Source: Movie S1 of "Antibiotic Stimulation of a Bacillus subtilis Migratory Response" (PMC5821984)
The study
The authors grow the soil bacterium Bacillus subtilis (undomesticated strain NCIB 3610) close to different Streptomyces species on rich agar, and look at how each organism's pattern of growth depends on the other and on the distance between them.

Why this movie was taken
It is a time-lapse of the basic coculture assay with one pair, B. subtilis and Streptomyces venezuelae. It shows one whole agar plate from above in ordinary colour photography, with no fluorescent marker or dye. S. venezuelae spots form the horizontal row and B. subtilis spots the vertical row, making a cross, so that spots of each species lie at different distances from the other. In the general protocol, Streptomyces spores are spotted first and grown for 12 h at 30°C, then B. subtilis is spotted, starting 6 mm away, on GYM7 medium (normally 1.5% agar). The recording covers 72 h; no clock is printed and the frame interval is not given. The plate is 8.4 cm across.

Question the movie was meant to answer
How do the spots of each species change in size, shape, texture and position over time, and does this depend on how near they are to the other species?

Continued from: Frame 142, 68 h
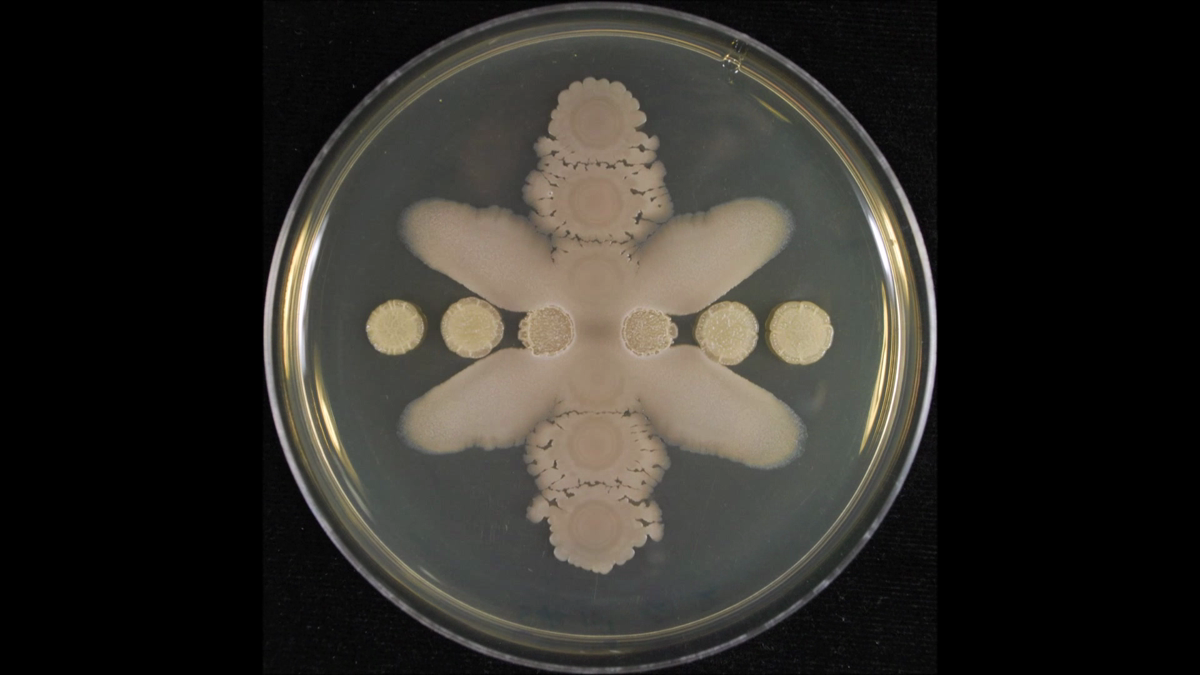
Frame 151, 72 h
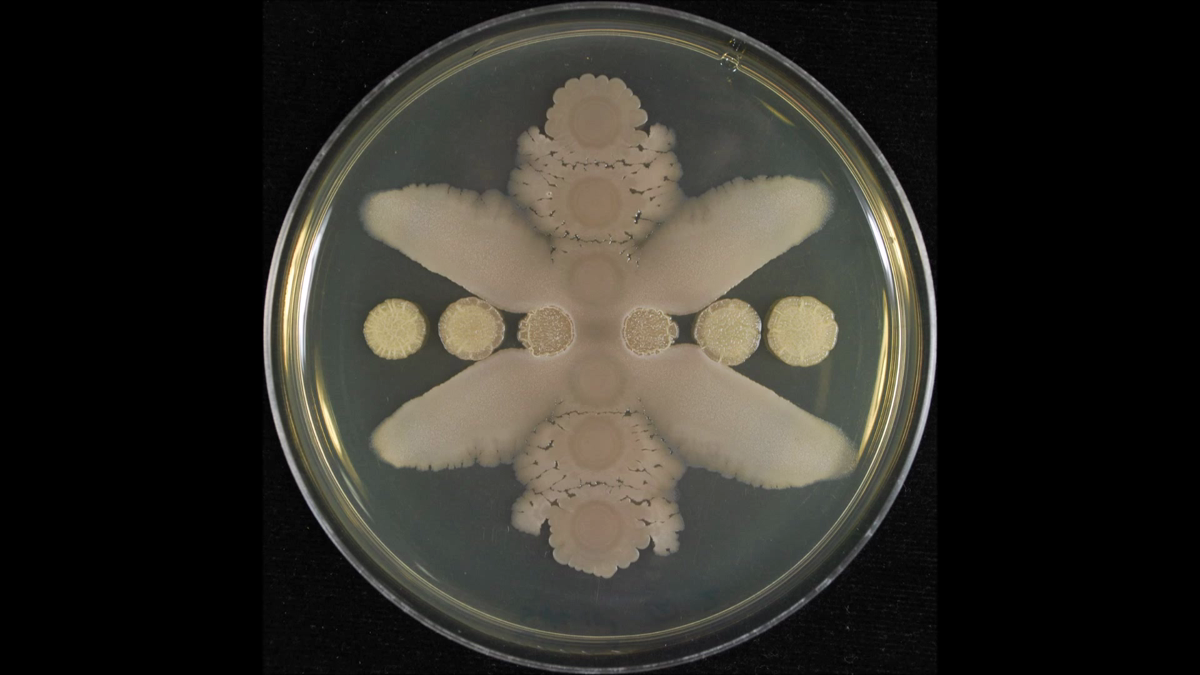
Bacillus subtilis ends the recording with its four lobes still moving away from the S. venezuelae row, now spanning about 59–61 mm with tips near the far edges of the outermost discs. Most of the roughly 5 mm gain per side comes in one step by 69 h, as colonies of both species enlarge and a lone colony on a companion plate jumps too, so another recording gap is likely. Later advance is only about 0.1–0.2 mm per hour, and the tips' diffuse fringes narrow, perhaps as cells thicken there and nutrients or surface moisture fall.

The inner edges barely shift while the outer flanks become notched, which still fits sliding beside inhibitory or depleted agar. Outermost B. subtilis colonies extend side flares on their centre-facing half that make them about 20–21 mm wide, as broad as the second-rank colonies, but gain only about 0.4 mm at their far ends. The bias toward the centre fits a weak, late cue, though plate-edge conditions are not excluded.

S. venezuelae changes in a graded way. Inner discs stay coarse and stalled; second discs, at least one touched by a lobe, turn duller and more mottled; outermost discs stay paler, still widen and gain raised ridges, mostly radial. The ridges form away from B. subtilis, so some of this texture is probably the mycelium maturing. Contact, antagonism or depletion could each explain the stall and dulling near B. subtilis; killing cannot be judged here.

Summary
*Bacillus subtilis* responds to nearby *Streptomyces venezuelae* by changing how it occupies the agar. *S. venezuelae* stays put as a hyphal mycelium, while *B. subtilis*, first visible at about 1.4 h, builds dense colonies that match at all distances until about 10 h. By 14 h its two colonies nearest the cross centre are wider. From about 18 h they spread mainly toward *S. venezuelae* as thin, smooth sheets, before contact, so a diffusible product or altered agar is the likely trigger. They reach the inner discs at about 26–27 h, skirt them by 43 h, and send out four lobes that veer from the row by 58 h and span about 60 mm at 72 h. The cohesive sheet fits surfactin-assisted sliding, though cells are unresolved. In the companion movie, a subinhibitory dose of chloramphenicol alone produces the same smooth, diffuse-edged spread, which its caption calls sliding; later work attributes the coculture response to chloramphenicol from *S. venezuelae* (PMC10983992). Farther colonies keep lobed, cleft margins. Inner *S. venezuelae* discs turn coarse and stall, while outer discs keep widening. Jumps near 50, 57, 63 and 69 h recur in *B. subtilis* grown alone, so they are probably recording gaps; the times and rates given are nominal.

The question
Both species change with distance, but *B. subtilis* far more. Its nearest colonies become asymmetric by 24 h, touch *S. venezuelae* by 27 h and form long smooth lobes by 58–72 h. Second-rank colonies widen moderately with clefts; the outermost keep bodies about 12 mm wide but gain late side flares that bring them to about 20–21 mm. *S. venezuelae* colonies never relocate; by 50 h inner discs are mottled, by 58 h knobbly, and by 72 h outer discs are larger, paler and ridged. The movie answers clearly for size, shape and position, but only partly for texture, because lighting shifts. It does not itself identify the cue or motility type. The companion plate of *B. subtilis* alone gives a lobed, cleft colony about 26 mm wide with no smooth lobes, so the sheets, not clefts or overall width, mark the response. There is no *S. venezuelae*-only control, so its texture changes cannot be assigned to *B. subtilis*.

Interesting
1. The lobes leave a wedge of clear agar beside the second and outermost *S. venezuelae* discs (58–72 h), although at least one lobe touches a second disc. *B. subtilis* may spread within a window of chloramphenicol concentration: about 1 µM mobilizes it and 16 µM inhibits its growth (PMC10983992). Nutrient depletion is an alternative. Confidence: high in the pattern, moderate in chloramphenicol as the trigger of spreading, low in the cause of the wedge. Test measured gradients, chloramphenicol-deficient *S. venezuelae*, and surfactin and flagellar mutants.

2. Inner *S. venezuelae* discs grow knobbly outgrowths toward *Bacillus*-free agar and otherwise stall (50–72 h). Contact may restrict hyphal growth or alter development. Confidence: moderate. Test with viability stains, sporulation markers, *B. subtilis* antibiotic mutants and *S. venezuelae* alone.

3. Outermost *B. subtilis* colonies produce side flares late, near their second-rank neighbours, yet their far ends lie only about 6 mm from the spot centre, against about 13 mm for a lone colony, and narrow gaps persist between same-strain colonies (72 h). A weak cue may arrive late, while crowding, depletion or plate-edge conditions restrain the rest. Faster-spreading variants are possible, but cells mobilized by chloramphenicol revert without it (PMC10983992). Confidence: low. Respot flare cells alone, sequence them, and repeat the cross without *S. venezuelae*.

